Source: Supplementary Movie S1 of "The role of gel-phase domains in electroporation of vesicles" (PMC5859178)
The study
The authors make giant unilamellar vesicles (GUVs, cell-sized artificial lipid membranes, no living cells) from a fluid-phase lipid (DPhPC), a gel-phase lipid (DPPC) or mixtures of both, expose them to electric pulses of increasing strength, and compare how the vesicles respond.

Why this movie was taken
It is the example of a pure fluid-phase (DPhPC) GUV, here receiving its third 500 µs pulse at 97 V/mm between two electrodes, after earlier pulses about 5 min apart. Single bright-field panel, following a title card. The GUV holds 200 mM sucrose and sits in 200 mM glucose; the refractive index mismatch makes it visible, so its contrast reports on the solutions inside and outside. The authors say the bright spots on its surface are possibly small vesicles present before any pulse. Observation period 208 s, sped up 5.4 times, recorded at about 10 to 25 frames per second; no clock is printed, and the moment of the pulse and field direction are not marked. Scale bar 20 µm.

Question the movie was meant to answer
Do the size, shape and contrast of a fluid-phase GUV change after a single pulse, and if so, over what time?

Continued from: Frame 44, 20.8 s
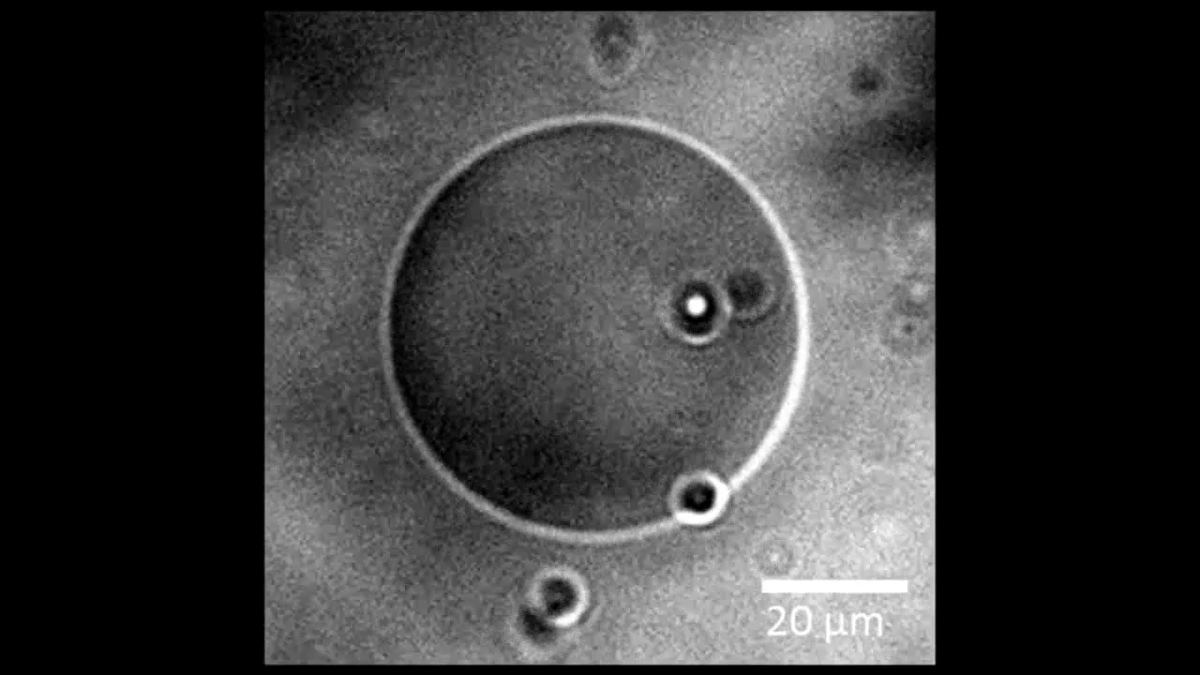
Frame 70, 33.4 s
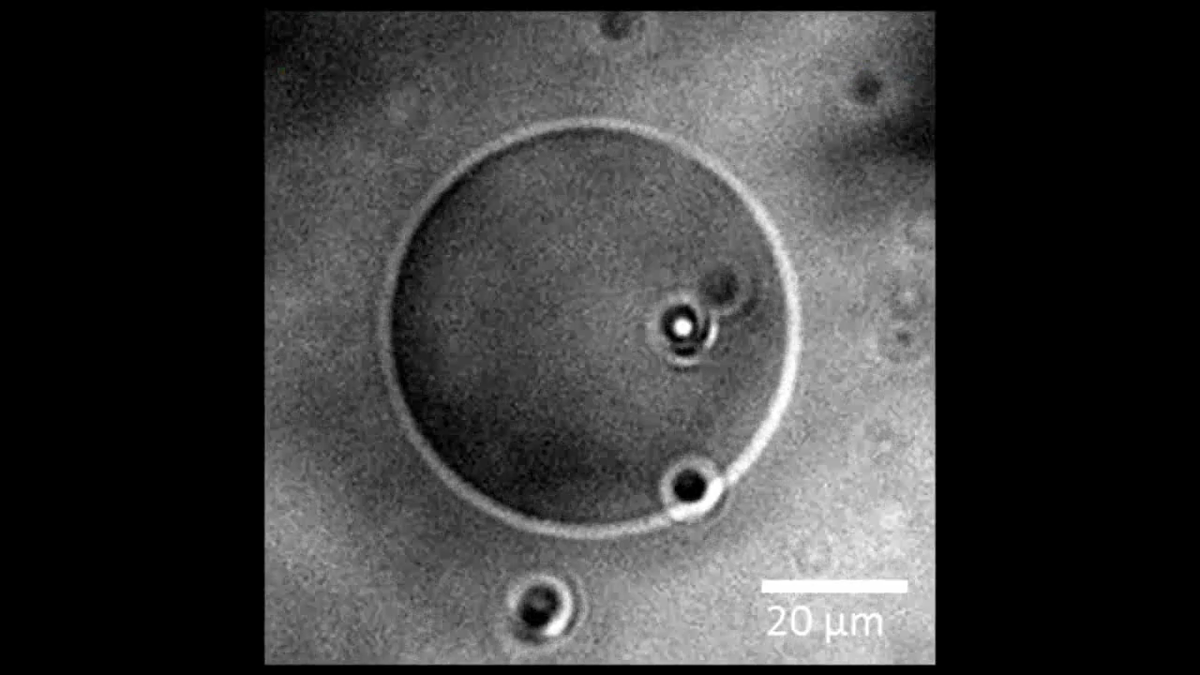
The GUV responds to the pulse abruptly and then goes on shrinking. The field is now marked, with the anode facing the flank far from the bright spot and the cathode facing the near flank, so every earlier frame is true baseline. The diameter holds near 57 µm for over a second after the caption appears at 27.6 s, drops by 0.5 to 0.8 µm between 29.0 and 29.5 s, when the pulse probably falls, then slides to about 55.5 µm. That is roughly 5% of membrane area and 7% of volume, although the rim also broadens slightly and a focus shift could add to the apparent loss.

In the same half second the attached bodies and the free pair all jump, by about 1 to 2 µm, with a shared component toward the anode side. This probably reflects a brief field-driven flow, so the rim body's shift says nothing about attachment.

The outline stays circular, so area and volume fell together; losing water alone would leave a slack membrane. Probably the pulse opened pores, lipid left the bilayer and tension pushed solution out, but neither pores nor expelled lipid are visible. The interior is about as dark against the bath as before, so most sucrose is retained.

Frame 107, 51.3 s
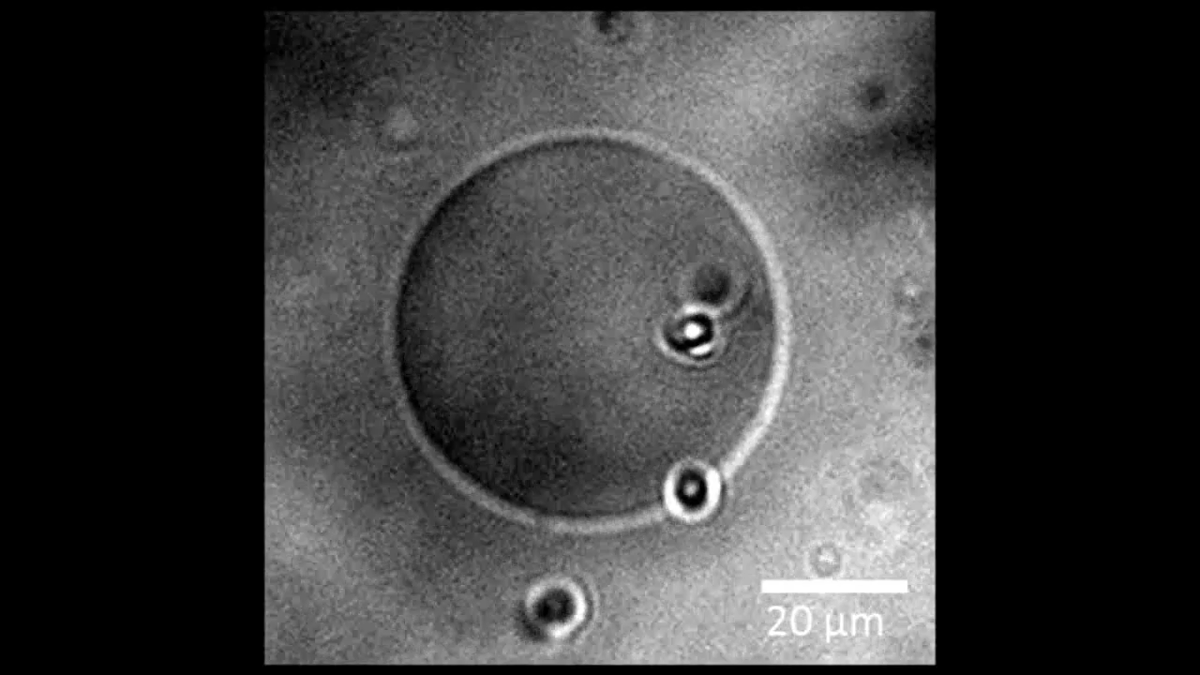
The GUV kept shrinking, which points to slow, lasting membrane leakage; in other neutral GUVs, visible pores reseal in about 10 ms (PMC6544639). Its diameter fell steadily from about 55.5 to 53 µm, near 0.12 µm per second, more gradually than the first drop. Relative to the pre-pulse 57 µm, that is roughly 13% of membrane area and 18% of volume. Because the outline stays round, the bilayer must be losing visible area as solution leaves; lipid is probably packing into vesicles or tubules too small to resolve, while tension drives fluid through long-lived pores. Glucose entering faster than sucrose leaves would instead favour swelling.

The interior remains darker than the bath, but the difference has fallen by roughly a tenth and the rim has dimmed. The rim's width hardly changes after about 40 s, so partial sugar exchange is likelier than a focus change alone.

The bright spot gains a second lobe, perhaps another small vesicle or gathered lipid, or a rotated body. The rim body had lain about 2 µm inside the bright rim; the retreating membrane now draws level with its centre, which turns bright. It has probably moved nearer the vesicle's equator while staying in contact.

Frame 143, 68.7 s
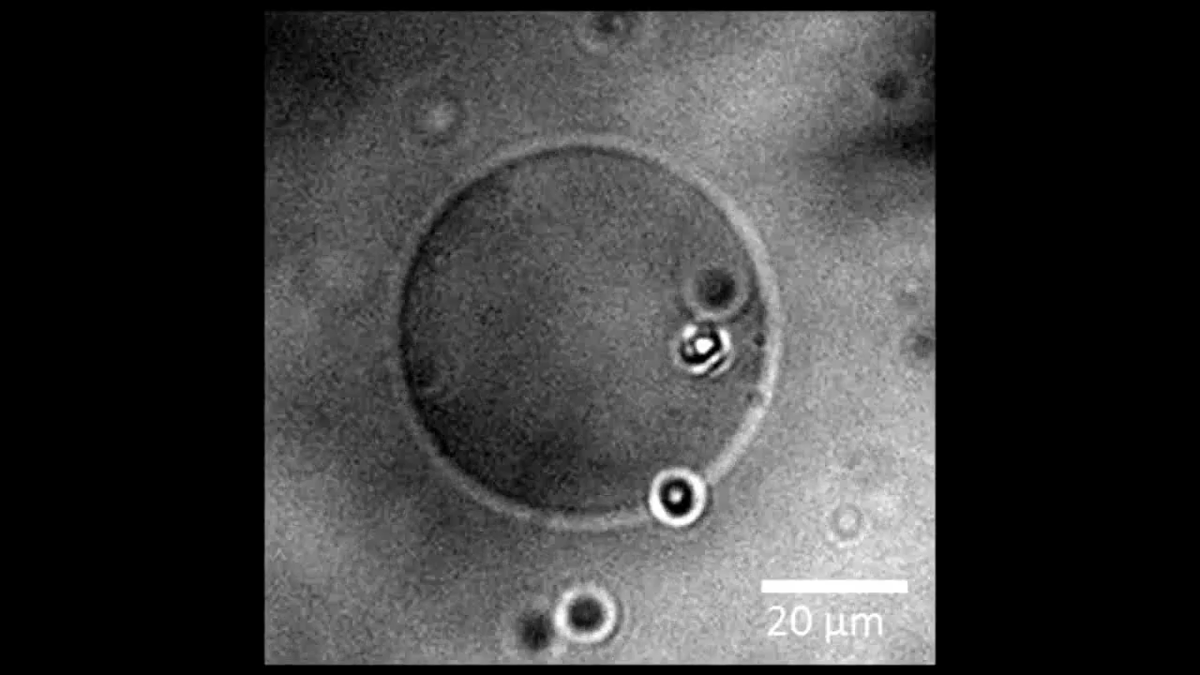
The GUV is still shrinking nearly 40 s after the pulse, so the damage far outlasts any millisecond resealing. The diameter falls gradually from about 53 to 51.5 µm, bringing the total loss to roughly 17% of membrane area and 25% of volume. The rate has eased to about 0.09 µm per second. The outline stays close to round, so area and enclosed solution are still being lost together.

Small dark specks appear just inside the cathode-facing membrane, and a fainter one near the anode-facing side. They may be lipid leaving the bilayer as tiny vesicles or folded membrane, which would help account for the missing area, but bodies that were already there could also have drifted into focus.

The interior's contrast with the bath has fallen to about three quarters of its pre-pulse value and the rim fades further, although the rim's width is nearly steady. Sugars are therefore probably exchanging through pores, not only being carried out with the lost volume.

The rim body stays within about half a micrometre of the membrane as it draws inward, while the free pair drifts separately in the bath. This makes attachment likely.

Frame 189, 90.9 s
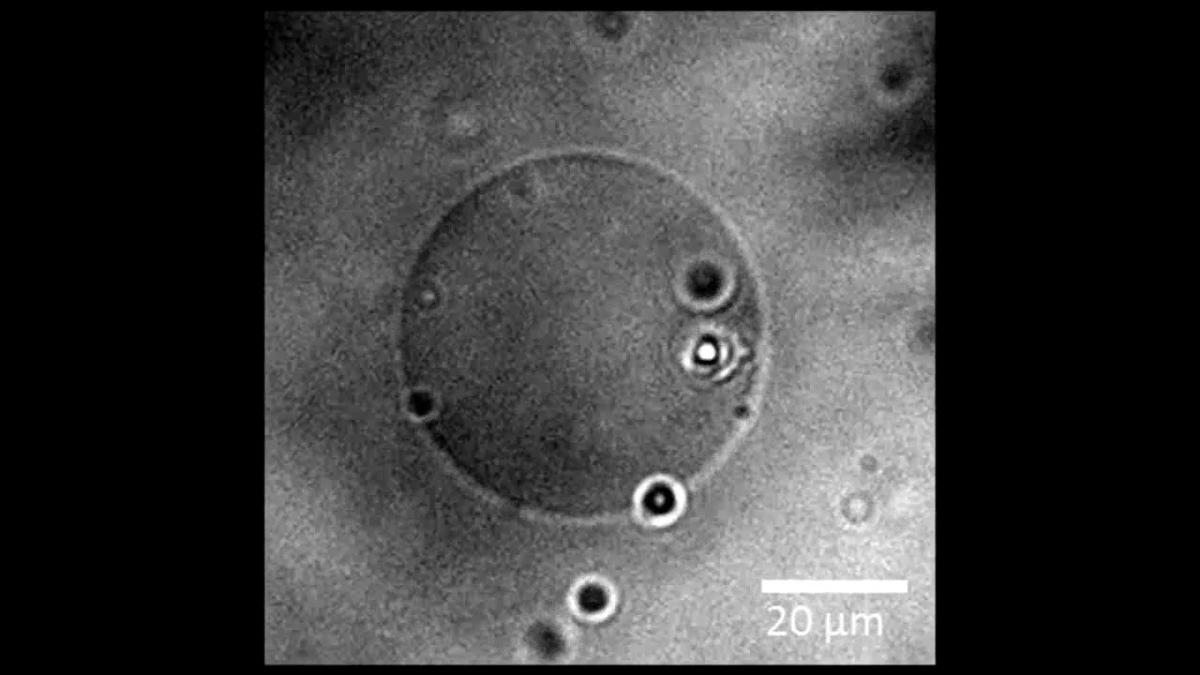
The GUV is still losing membrane and contents, a little more slowly: its diameter falls by 1 to 1.5 µm, to near 50.3 µm, at about 0.07 µm per second. The total loss is now roughly 22% of membrane area and 31% of volume. The gradual easing would fit pores closing, or tension falling as the vesicle empties. The interior remains darker than the bath, but the difference is only a little over half its pre-pulse value. Most of that fading precedes the sharper focus at the end, so a substantial part of the sugar difference has probably been lost by exchange.

The outline is briefly not round. From about 77 to 84 s, the cathode-facing membrane bulges by nearly 1 µm at a small dark body and runs almost straight from there to the rim body, then rounds up again. Lipid gathered or folded there may be pinning the bilayer locally.

Several small bodies now line the membrane on both sides. The anode-facing one darkened before the focus shift, so it probably moved toward the focal plane; whether it formed from expelled lipid remains open.

The rim body slides about 2 µm along the membrane, as a tethered vesicle on a fluid bilayer could. The free pair below has separated by about 1 µm, so my suggestion that they are stuck together weakens.

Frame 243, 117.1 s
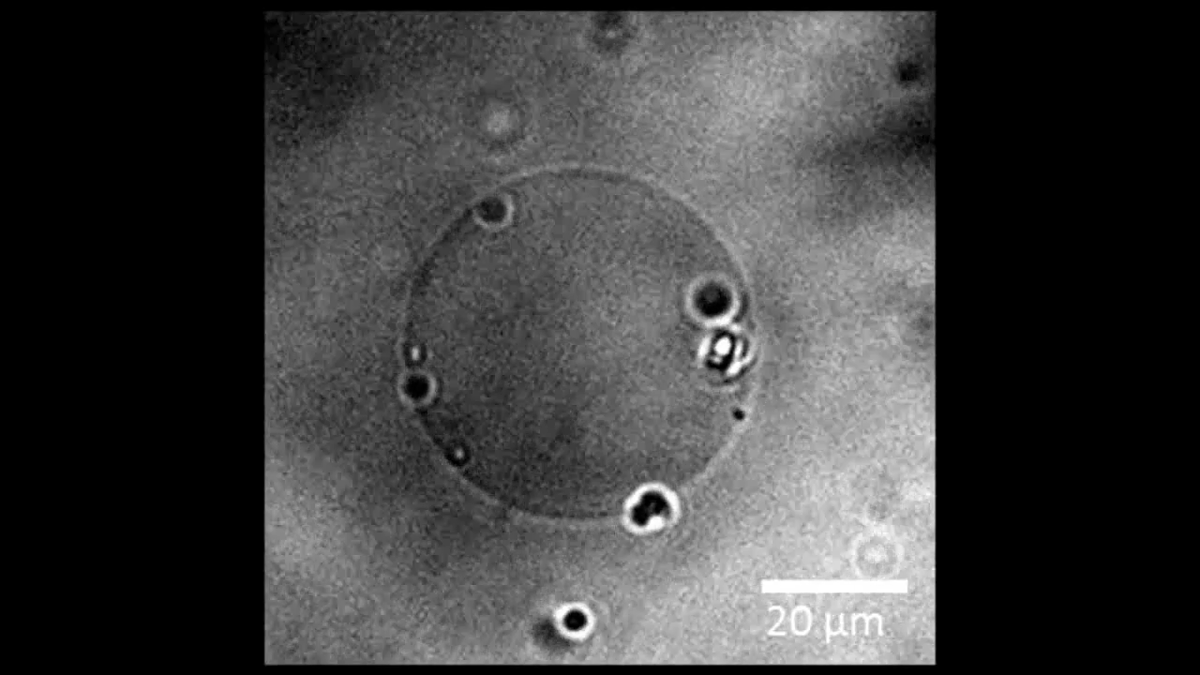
The GUV keeps losing membrane and contents: its diameter falls gradually by about 1.6 µm, to 48.7 µm, bringing the total loss to roughly 27% of area and 37% of volume. The rate, about 0.06 µm per second, is still easing smoothly, so the driving tension or the number of open pores is probably declining step by step with no sudden closure. Tension still drives solution out while lipid leaves the main bilayer.

The outline is close to circular again and the cathode-facing flank is no longer straight, so any local pinning was weak or temporary. The interior remains darker than the bath, but the difference has dropped to about two fifths of its pre-pulse value. The focus sharpened near 91 to 94 s without a jump in contrast, which favours continuing sugar exchange over an optical cause.

Attached bodies seem to slide independently: a small bright one travels about 8 µm along the anode-facing rim, as a fluid bilayer would allow. The lower rim body becomes lobed just before 100 s and stays so. It may have joined another vesicle, gathered lipid or rotated; fusion is not shown.

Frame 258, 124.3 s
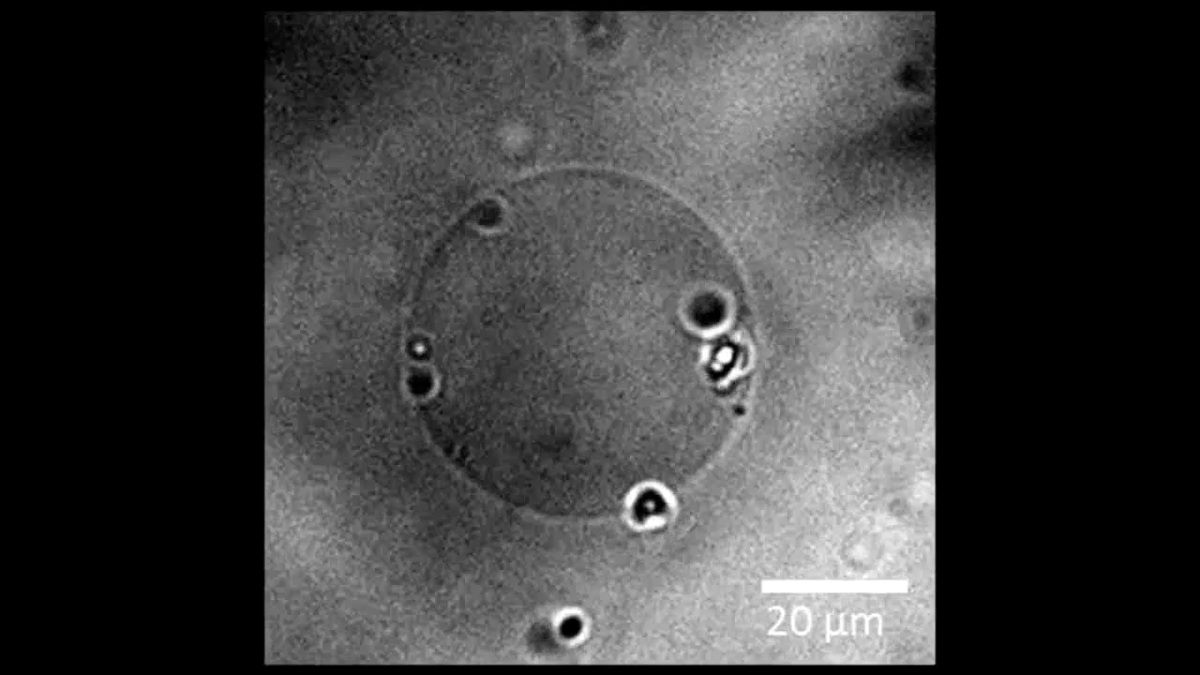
The GUV is still shrinking, though slowly: over these 7 s its diameter falls by 0.3 to 0.4 µm, to about 48.3 µm, while the outline stays round. The rate, near 0.05 µm per second, continues the gradual easing, so the leak has weakened but not sealed. The interior is still slightly darker than the bath, by about two fifths of the original difference, so some of the sugar difference survives.

The attached bodies keep moving independently. On the anode-facing side, the small bright one moves about 2 µm away from its dark neighbour and then returns, a back-and-forth that fits diffusion along a fluid bilayer better than steady flow. Near the cathode, the large dark body and the bright cluster edge 1 to 2 µm toward the small speck, without merging.

The lower rim body changes from lobed to nearly symmetrical around a bright centre. This favours rotation, internal rearrangement or a focus change over my suggestion that it gained another vesicle or lipid.

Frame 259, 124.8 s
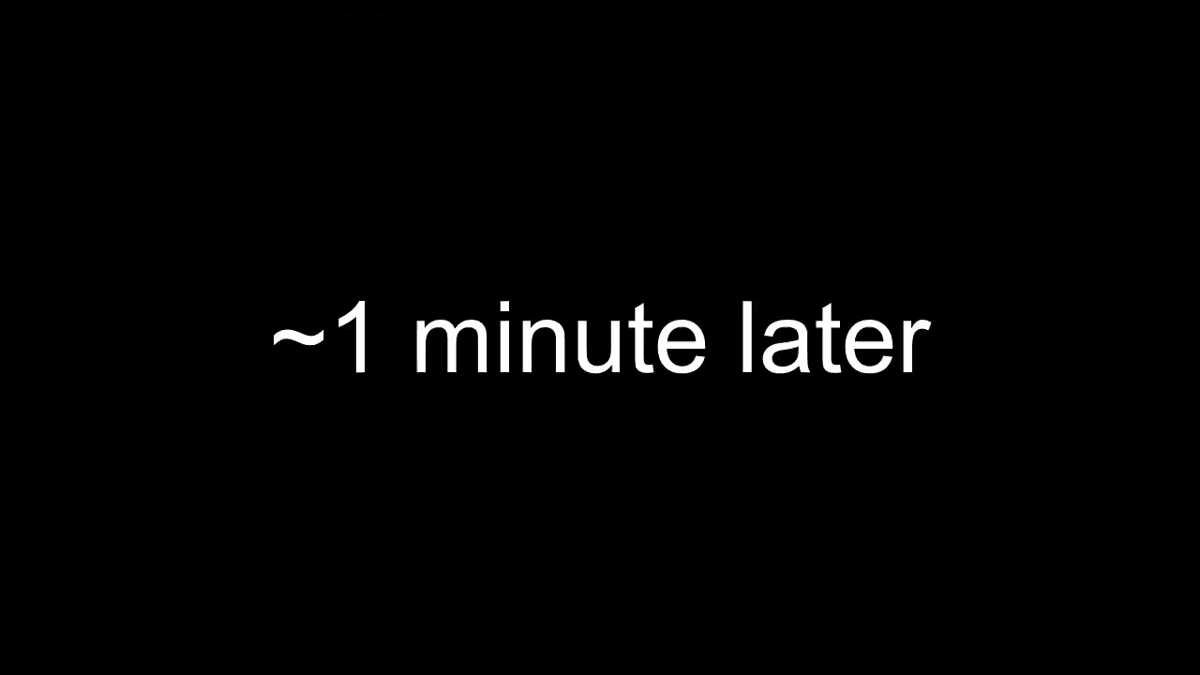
The vesicle is out of view, so nothing about its state can be judged: a card reading "~1 minute later" replaces it, and the missing minute is probably not fully counted in the time labels. Whatever happens in that gap, including any resealing or budding, will be seen only as an end result.

The gap does test whether the leak has closed. If the DPhPC bilayer keeps shedding lipid and solution at the latest rate, 0.05 to 0.06 µm of diameter per second, it should return about 3 µm smaller, near 45 µm, or a little larger if the rate keeps easing. If its pores have resealed, it should stay close to 48.3 µm.

Contrast is a separate test. Outflow alone removes sucrose without diluting what remains, so marked fading at similar focus would point to sugars exchanging through persistent pores, whereas preserved contrast would suggest that little exchange occurred.

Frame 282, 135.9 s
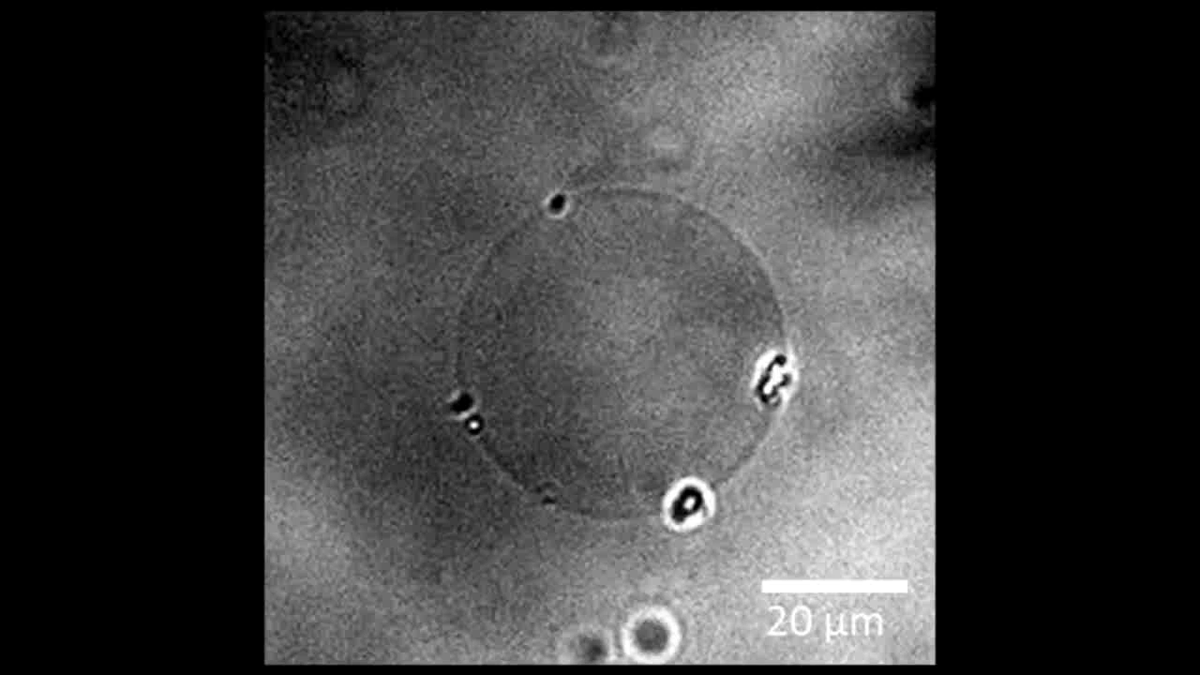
The GUV kept losing membrane and contents into the gap, so its leak had not sealed when the view was cut. The DPhPC bilayer returns as a closed, nearly round vesicle about 45.9 µm across, some 2.5 µm smaller and between my two predictions. If about a minute passed, shrinkage averaged about 0.04 µm per second, slower than before; the gap hides whether it eased steadily or stopped partway. Since the pulse, the vesicle has lost roughly 35% of its area and nearly half its volume.

The interior is now only slightly darker than the bath and barely distinct on the anode-facing side, although the rim bodies look sharp. The overall difference is about a quarter of its pre-pulse value, down from about two fifths before the gap. This favours sugar exchange through lasting pores, but the uneven background and a shift of the vesicle across it limit the conclusion.

The cathode-facing bodies now form one compact, lobed cluster on the membrane, perhaps gathered as the surface shrank. They could include lipid shed from the bilayer, but neither shedding nor fusion was seen.

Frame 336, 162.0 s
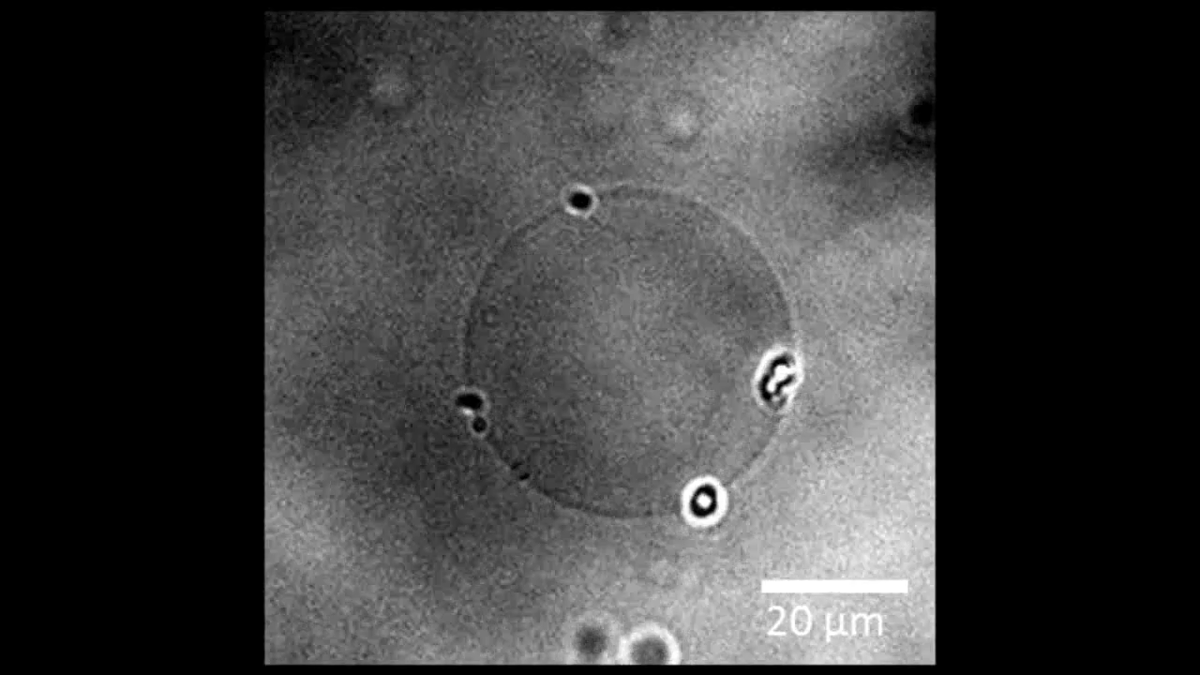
The GUV has stopped shrinking: over 26 s its diameter stays at about 45.9 µm, steady to within about 0.1 µm, and its outline remains round. The rate seen before the gap would have removed about 1.5 µm. Shrinkage therefore probably ended, or nearly ended, during the unseen minute, which would explain the slow average across it.

Either the pores have resealed, or the tension driving outflow and lipid loss has relaxed, leaving some pores open. The interior remains slightly darker than the bath, by about a quarter of the original difference, with no clear further fading, so a sugar difference survives. This favours a mostly closed bilayer but cannot exclude slow exchange.

The membrane is still fluid. The small speck moves 4 to 5 µm along the lower rim toward the anode-facing bodies, and the upper dark body slides about 2 µm relative to the vesicle. The lower rim body becomes symmetrical again, supporting rotation or a focus change over fusion.

